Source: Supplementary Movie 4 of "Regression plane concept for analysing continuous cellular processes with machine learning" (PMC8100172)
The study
The authors build software in which an expert places example cells on a 2D plane and a trained regression model predicts where all other cells lie. One test uses Drosophila blood cells (hemocytes): early third-instar larvae are wounded with an insect pin, blood is collected 12 h later, and the cells are cultured ex vivo at 25 °C and imaged.

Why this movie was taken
It follows one hemocyte as an individual example. After a title card, the left panel shows the microscope image, with the frame number above and axes apparently in pixels. Markers are eaterGFP (plasmatocyte marker, presumably the green) and MSNF9MOmCherry (lamellocyte marker, presumably the red). The right panel (Trajectory ID 670) is the regression plane, a unit square, with the cell's predicted position and path; the path between frames is interpolated. The experiment took 15 frames, 2 h apart, with a 60× objective. No scale bar is known.

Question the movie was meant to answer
How do this cell's shape, size and marker signals behave over time, and how does its predicted position on the plane behave alongside them?

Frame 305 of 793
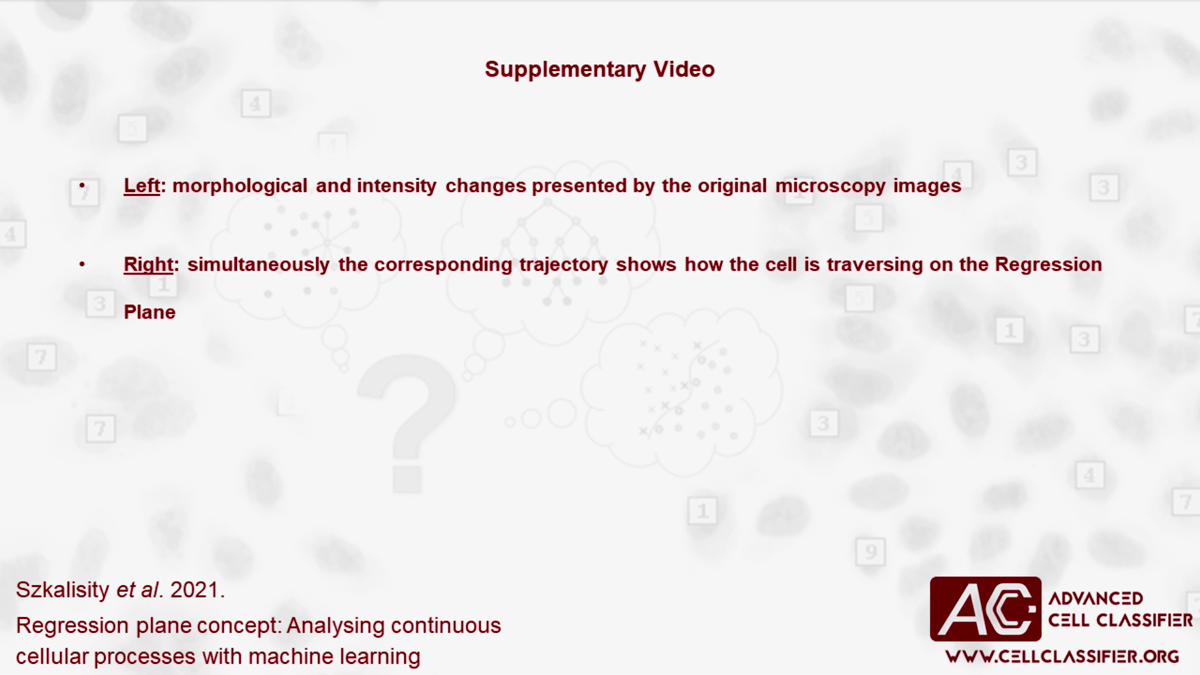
The system is the cellular arm of the *Drosophila* larval immune system. In other work, most circulating hemocytes of a healthy larva are plasmatocytes, small round phagocytes that carry surface receptors such as Eater. Lamellocytes, large, flat, adhesive cells that encapsulate objects too big to engulf, are rare until parasitoid wasp attack or wounding induces them. Many then arise from plasmatocytes, which spread, rebuild their actin cytoskeleton and change gene expression, while others come from dedicated precursors.

Here a pin wound supplied the stimulus, and the cells were bled 12 h later, so any response was probably under way before imaging began. The two reporters follow opposite ends of this transition: eaterGFP reports plasmatocyte identity, and MSNF9MOmCherry reports an enhancer of *misshapen*, a kinase gene active in lamellocytes. A converting cell could carry both for a time, because stable fluorescent protein outlasts promoter shutdown. The experiment asks whether one cell's shape, size and reporters change together, and whether its predicted position on the plane follows.

The hemocyte's state is still unknown: this frame is only a title card announcing "morphological and intensity changes" beside a trajectory, and the faint nuclei behind the text are decoration, not evidence about this cell.

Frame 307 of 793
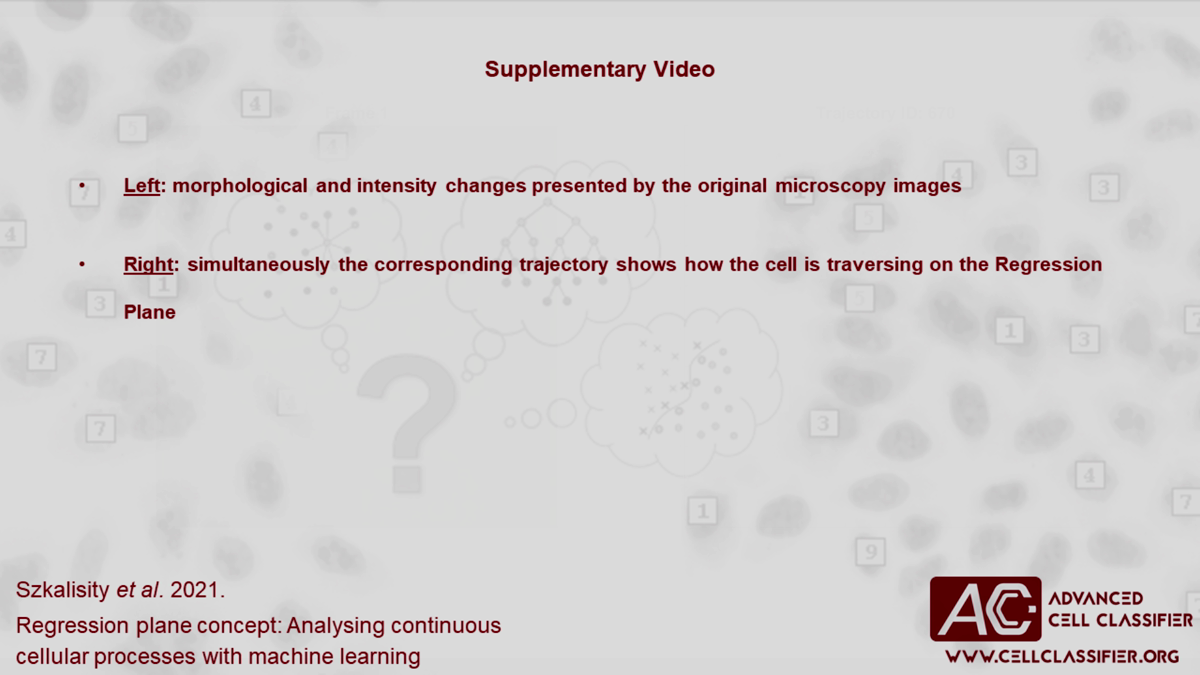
The hemocyte has still not appeared, so this interval says nothing about its shape, its size or its two reporters. The title card is only fading out, and its dimming is a video transition, not a loss of fluorescence or any cellular response; no experimental time passes here.

The first image of the cell will matter most as a baseline. Because the larva was wounded at least 12 h before imaging, the hemocyte could enter the record as an unconverted plasmatocyte with eaterGFP alone, as an intermediate carrying both reporters, or as a cell already showing MSNF9MOmCherry. With images 2 h apart, slow changes in reporter protein should be resolvable, whereas spreading or retraction of the cell edge, which actin can drive within minutes, may happen unseen between images.

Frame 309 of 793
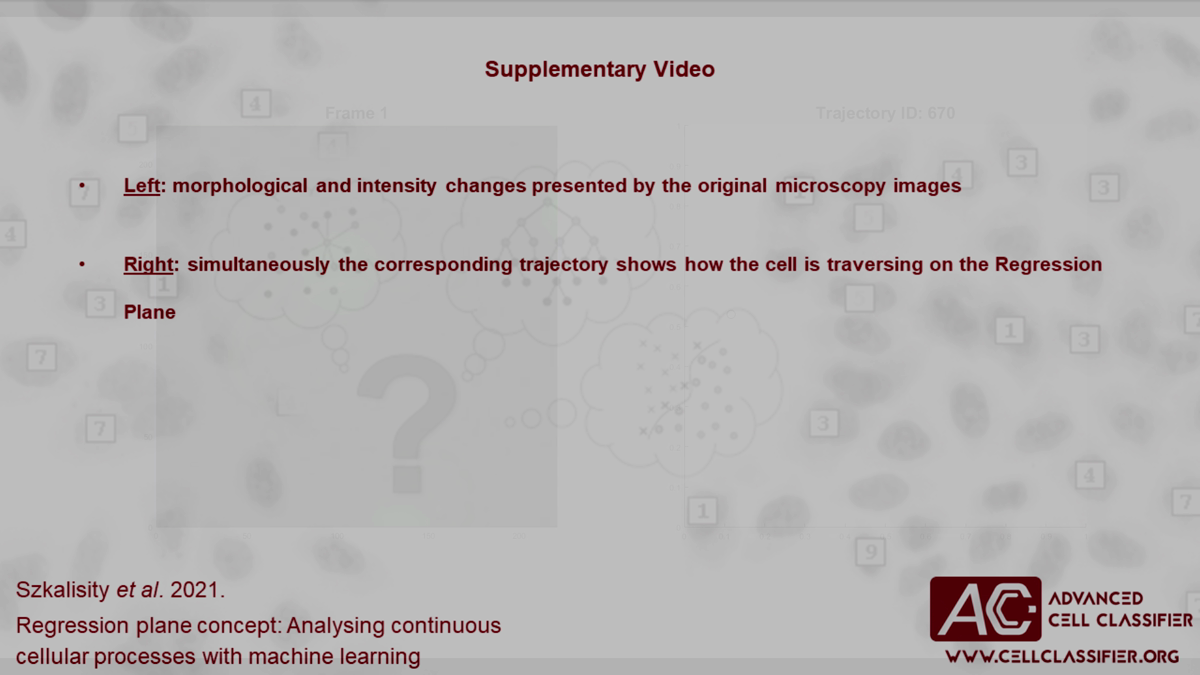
The hemocyte's first image is only now beginning to blend in beneath the title card, so no experimental time has passed and no cellular change can be read. The dark square labelled Frame 1 is the microscope field. Within its upper part a very faint patch carries the tint expected of eaterGFP, the presumed plasmatocyte reporter. If the patch persists once the text clears, at least one cell here still holds plasmatocyte reporter protein 12 h or more after wounding. That would fit either an unconverted plasmatocyte or an early intermediate in which GFP outlasts its promoter's activity.

No MSNF9MOmCherry signal can be distinguished yet, but the overlay is too weak for its absence to mean anything, particularly beneath text and artwork. The patch's outline is equally unreliable as a guide to how far the cell has spread, and the cell's starting position on the plane is not yet legible.

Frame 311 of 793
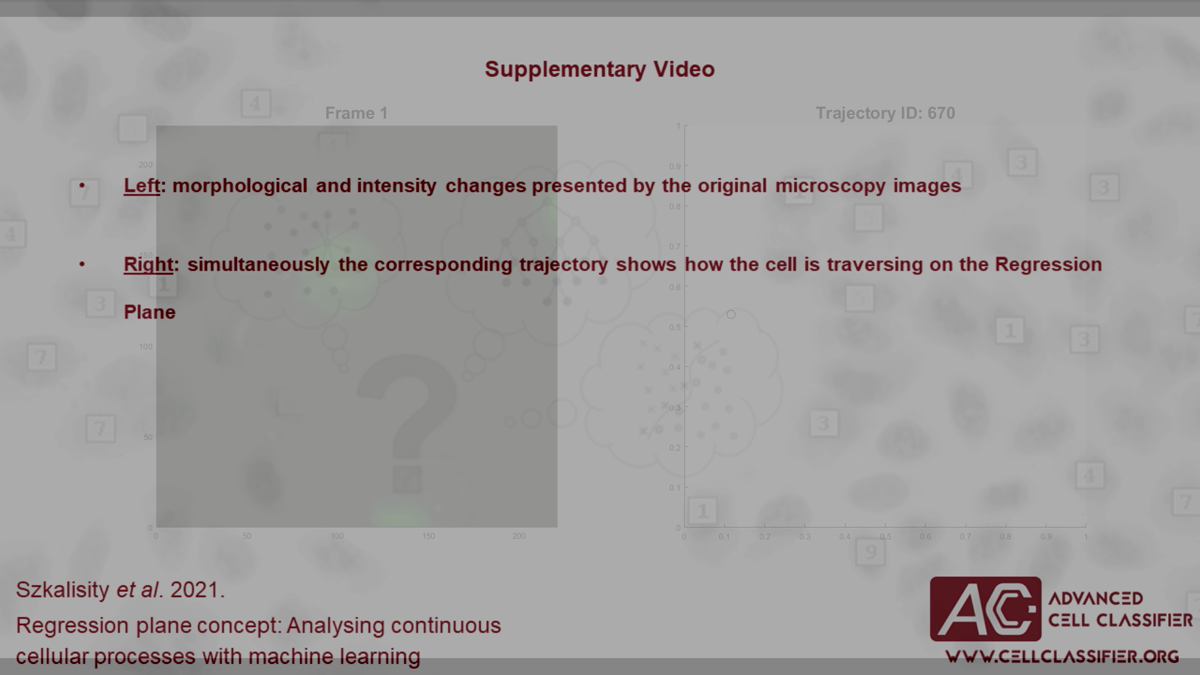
At least three hemocytes in this culture appear to hold eaterGFP in the first image, so plasmatocyte reporter protein is probably still present in several cells 12 h or more after wounding. The patch suspected earlier has persisted as a broad, rounded signal, and two more now emerge, cut off by the field's right and lower edges. Their brightening is the image blending in, not reporter synthesis, because no experimental time has passed.

The fully visible cell is probably the tracked one, being nearest the centre. The published eaterGFP reporter carries a nuclear localization signal, while the misshapen-enhancer mCherry is cytoplasmic (PMC4945071). If the same constructs are used here, the patch marks this cell's nucleus and says nothing about how far its thin cytoplasm has spread. No MSNF9MOmCherry is distinguishable, though the overlay could mask a weak signal, leaving an early intermediate possible. A faint small circle near the plane's left side, about mid-height, may be the cell's starting prediction.

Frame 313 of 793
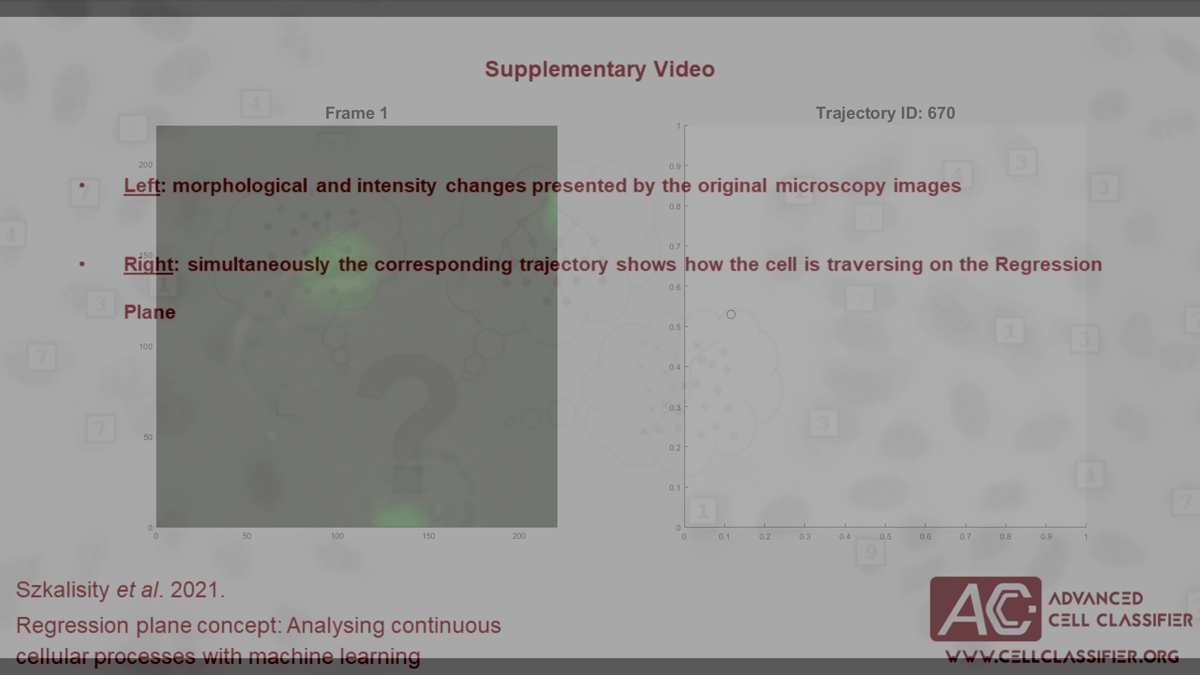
The tracked hemocyte probably begins this record still rich in eaterGFP. Its signal is now clearly a rounded, compact patch, as expected for a nuclear-targeted reporter; its soft border comes from the image still blending in, so no experimental time has passed and no reporter has been made. No MSNF9MOmCherry is distinguishable, which leans toward a plasmatocyte or an early intermediate, though a weak signal could still be masked.

Faint pale arcs now show beyond the GFP, one to the side of this cell and another around the partly visible cell at the lower edge. They are probably the margins of thin cytoplasm that a nuclear reporter would not mark, or else the edges of unlabelled neighbours, so the GFP patch understates cell area if they belong to these cells.

The suspected starting prediction is confirmed at about 0.12, 0.53. What that position means biologically is not given, so it serves only as a baseline.

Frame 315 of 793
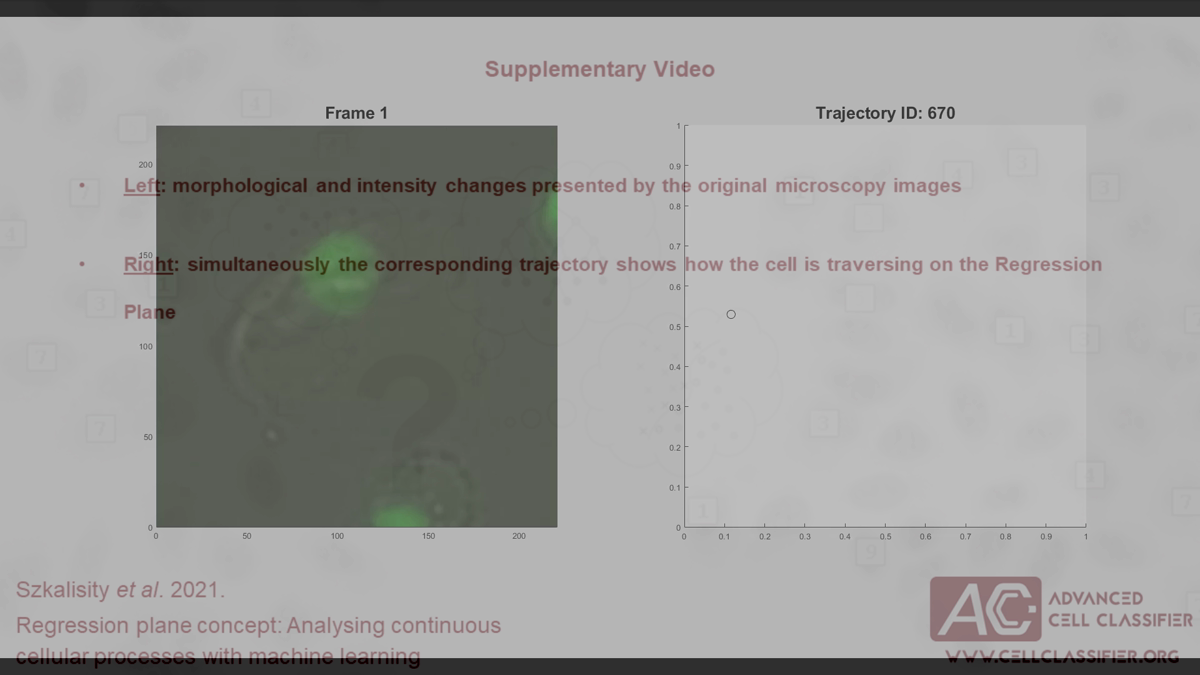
The hemocytes now look more spread than their eaterGFP signal alone suggested, although the movie is still blending in its first image and no experimental time has passed. The pale arc beside the presumed tracked cell resolves into a long, curved edge that sweeps away from the compact GFP patch. It is probably the thickened or folded margin of a thin, actin-supported sheet whose nucleus carries the GFP, although the edge of a separate flat cell with little GFP is not yet excluded. If it is a separate cell, my earlier choice of the GFP-bright cell as the tracked one is less secure.

The neighbour at the lower edge gives a clearer case. Its granular, rounded body extends well beyond a bright patch, as expected for cytoplasm around a GFP-marked nucleus. Spreading alone does not identify a lamellocyte, because plasmatocytes also flatten on culture surfaces. MSNF9MOmCherry remains undetectable beneath the text, and the prediction still sits near 0.12, 0.53.

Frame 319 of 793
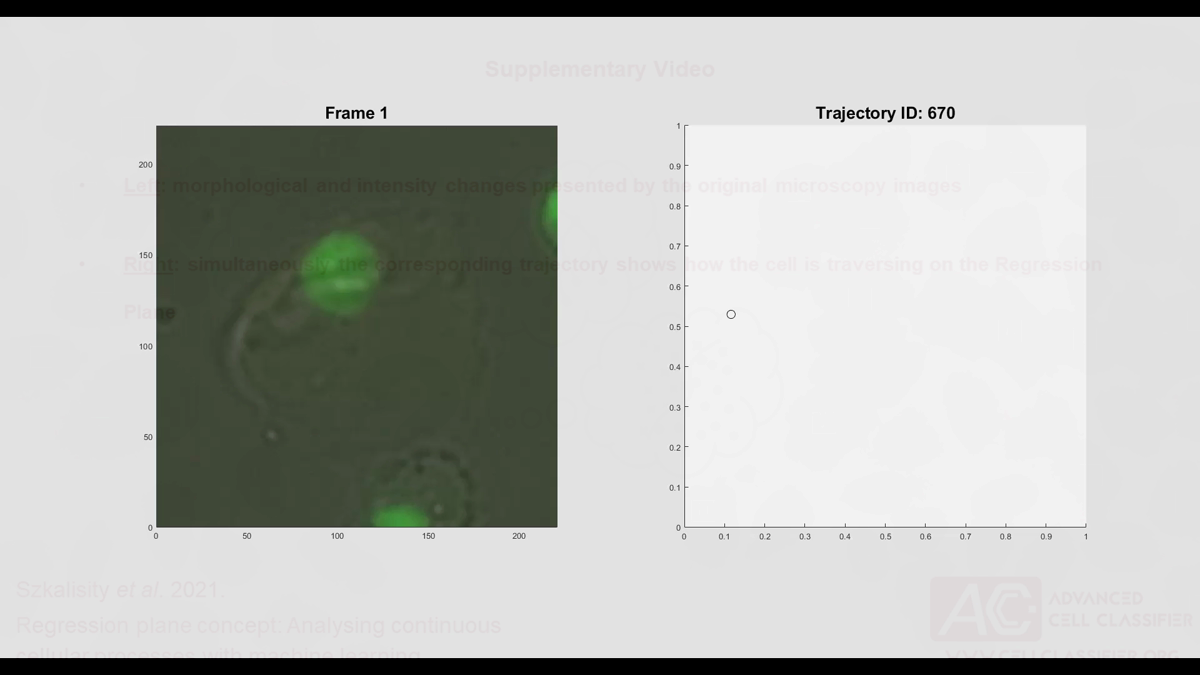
The tracked hemocyte may already be a broad, flat cell at the start of the record, though no experimental time has passed. With the title nearly gone, the long curved edge and a fainter boundary opposite suggest one thin outline several times wider than the eaterGFP disc, with the disc lying inside it near one side. The image's centre falls within this outline, so the flat cell is probably the tracked one.

The GFP disc now looks sharp-edged, so its earlier soft border came from the overlay. A sharp, round disc with GFP-poor surroundings fits this cell's nucleus, placed off-centre in its sheet; a separate rounded cell resting on top is less likely, given a nuclear-targeted reporter and the lower neighbour's similar arrangement. The curved edge appears to continue as bright bands across the disc, so part of the sheet is probably folded over the nucleus rather than fully laid out.

MSNF9MOmCherry is still not evident, so spreading has probably begun before visible lamellocyte reporter. The prediction stays near 0.12, 0.53.

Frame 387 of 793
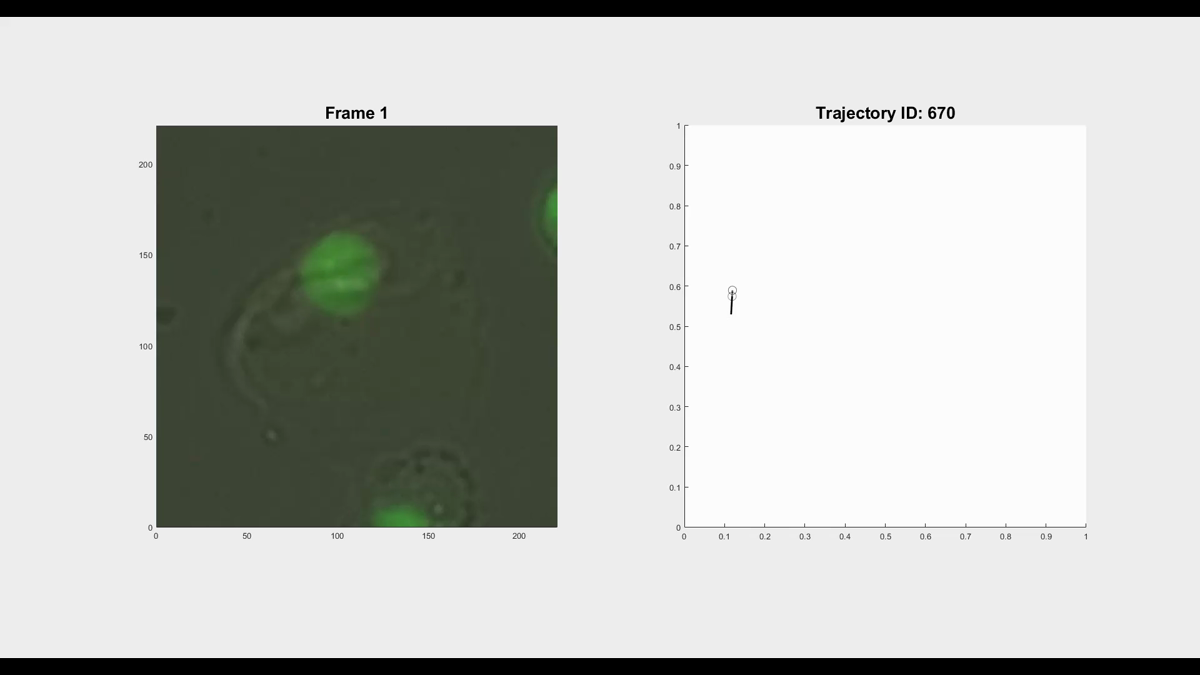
The hemocyte is still essentially in its first recorded state, so no change in shape, size or reporter can be read over this interval. The predicted position has begun to climb from about 0.53 to 0.59 at nearly constant 0.12, while the image still shows Frame 1. The movement is therefore interpolation toward the next prediction, not a response timed to this moment.

With the title gone, the baseline is firmer. The presumed tracked cell is probably already broad and flat, with eaterGFP confined to a sharp disc and no MSNF9MOmCherry distinguishable. Adhesion and actin-driven spreading could produce this shape without a change of identity, so it does not by itself show conversion to a lamellocyte.

The disc is most probably the cell's nucleus, because the published reporter is nuclear-targeted (PMC4945071) and the sheet around it shows no clear GFP. It lies well to one side of the outline, beside the folded margin, as might be expected of a cell whose sheet has not yet spread evenly around it.

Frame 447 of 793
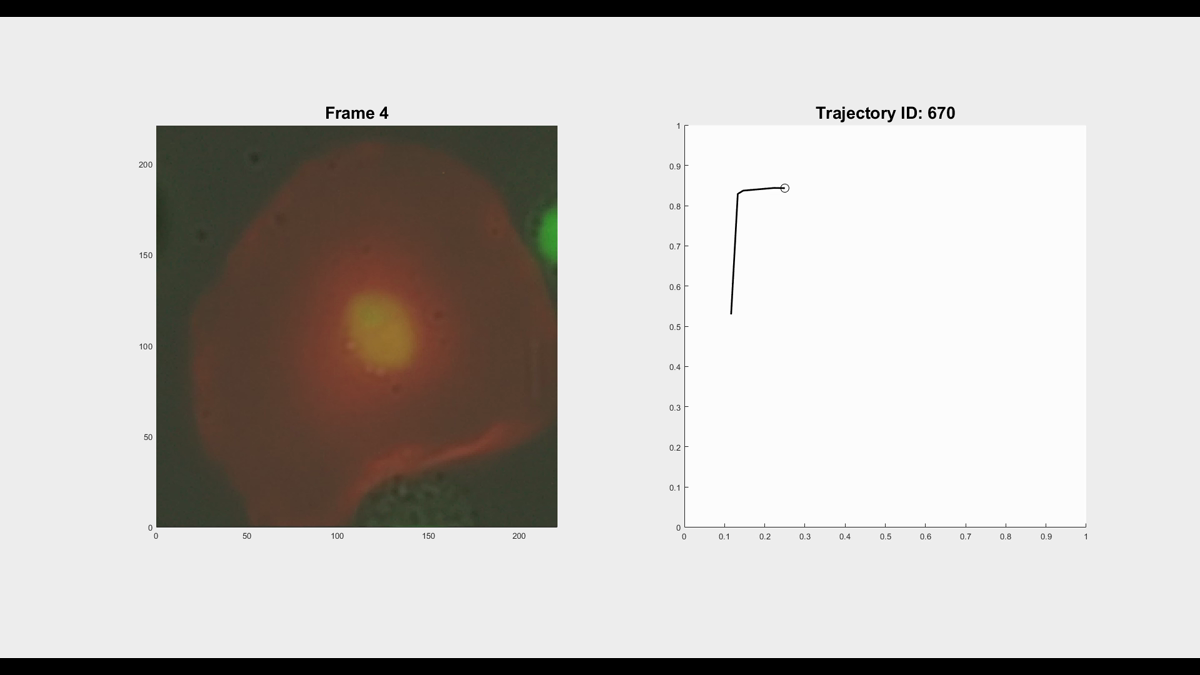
The hemocyte is now switching on the lamellocyte reporter while still holding plasmatocyte reporter protein, the intermediate state expected if a plasmatocyte is converting. Over images 1 to 4 (about 6 h), its folded margin opens out into a broader, even sheet by image 2, while MSNF9MOmCherry is barely visible. The mCherry then builds up across the whole sheet, strongest around the nucleus, where the cell is probably thickest.

The nucleus also travels: it starts nearly one nuclear diameter from the sheet's centre in image 2 and is almost central by image 4, at the mCherry peak. Cytoskeletal centring as the sheet spreads evenly could do this, though no cytoskeleton is labelled. It becomes smaller and oval in image 4. Its total GFP falls by about a quarter while the neighbour at the side ends almost as bright as it began and without mCherry, which suggests reduced eater expression or GFP turnover more than general bleaching. A bright concave margin beside the lower neighbour may be a ruffle or fold.

The prediction rises to about 0.83 with spreading, then moves right to 0.25 as mCherry strengthens.

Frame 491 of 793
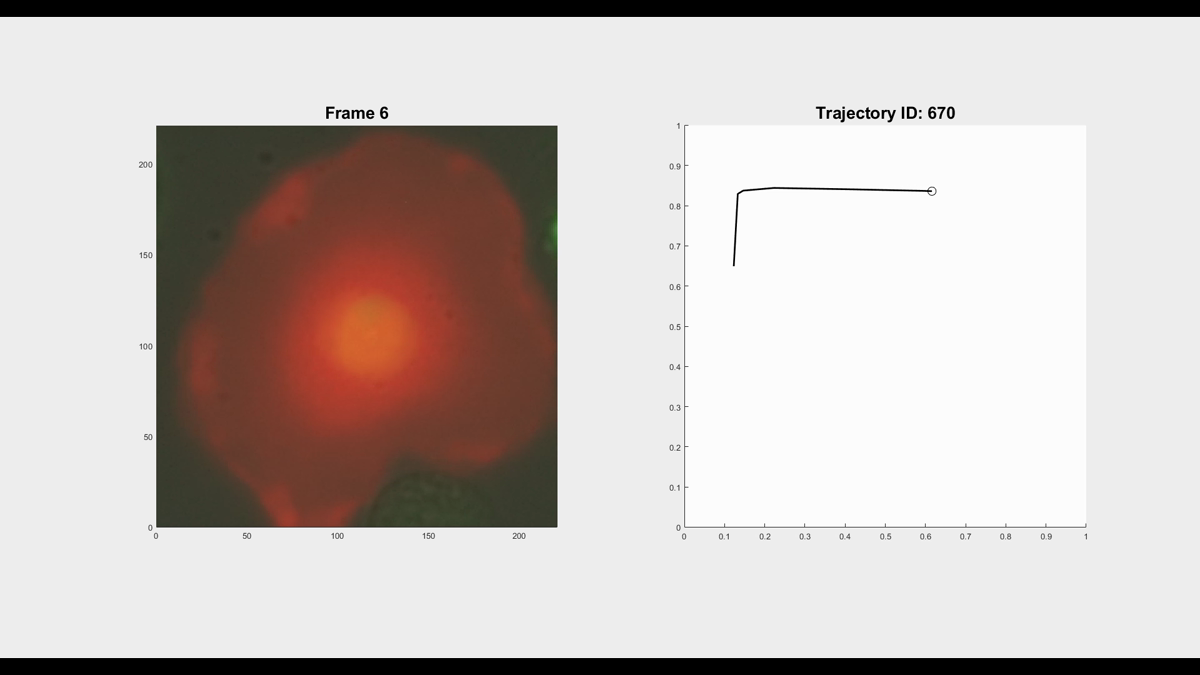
The hemocyte is now mainly accumulating lamellocyte reporter, having largely finished spreading. Over images 4 to 6 (about 4 h), its outline stays similarly broad while total MSNF9MOmCherry in view roughly doubles, most around the nucleus, where the cell body is probably thickest. This suggests that sustained enhancer activity is adding reporter faster than it is lost; shrinkage would not explain the rise. Flattening therefore came before most of the reporter gain in this cell.

The nucleus rounds up and enlarges again. Its eaterGFP becomes paler mainly because the same amount now fills a larger nucleus: total nuclear GFP hardly changes, so the shift toward mCherry here is reporter gain rather than GFP loss.

At the margin, the fold beside the lower neighbour subsides as several mCherry-rich patches appear elsewhere, probably locally thickened or ruffled edge. The edge is thus still remodelling.

The prediction moves from about 0.25 to 0.62 at nearly constant 0.84, consistent with its horizontal coordinate following reporter state and its vertical one following spreading.

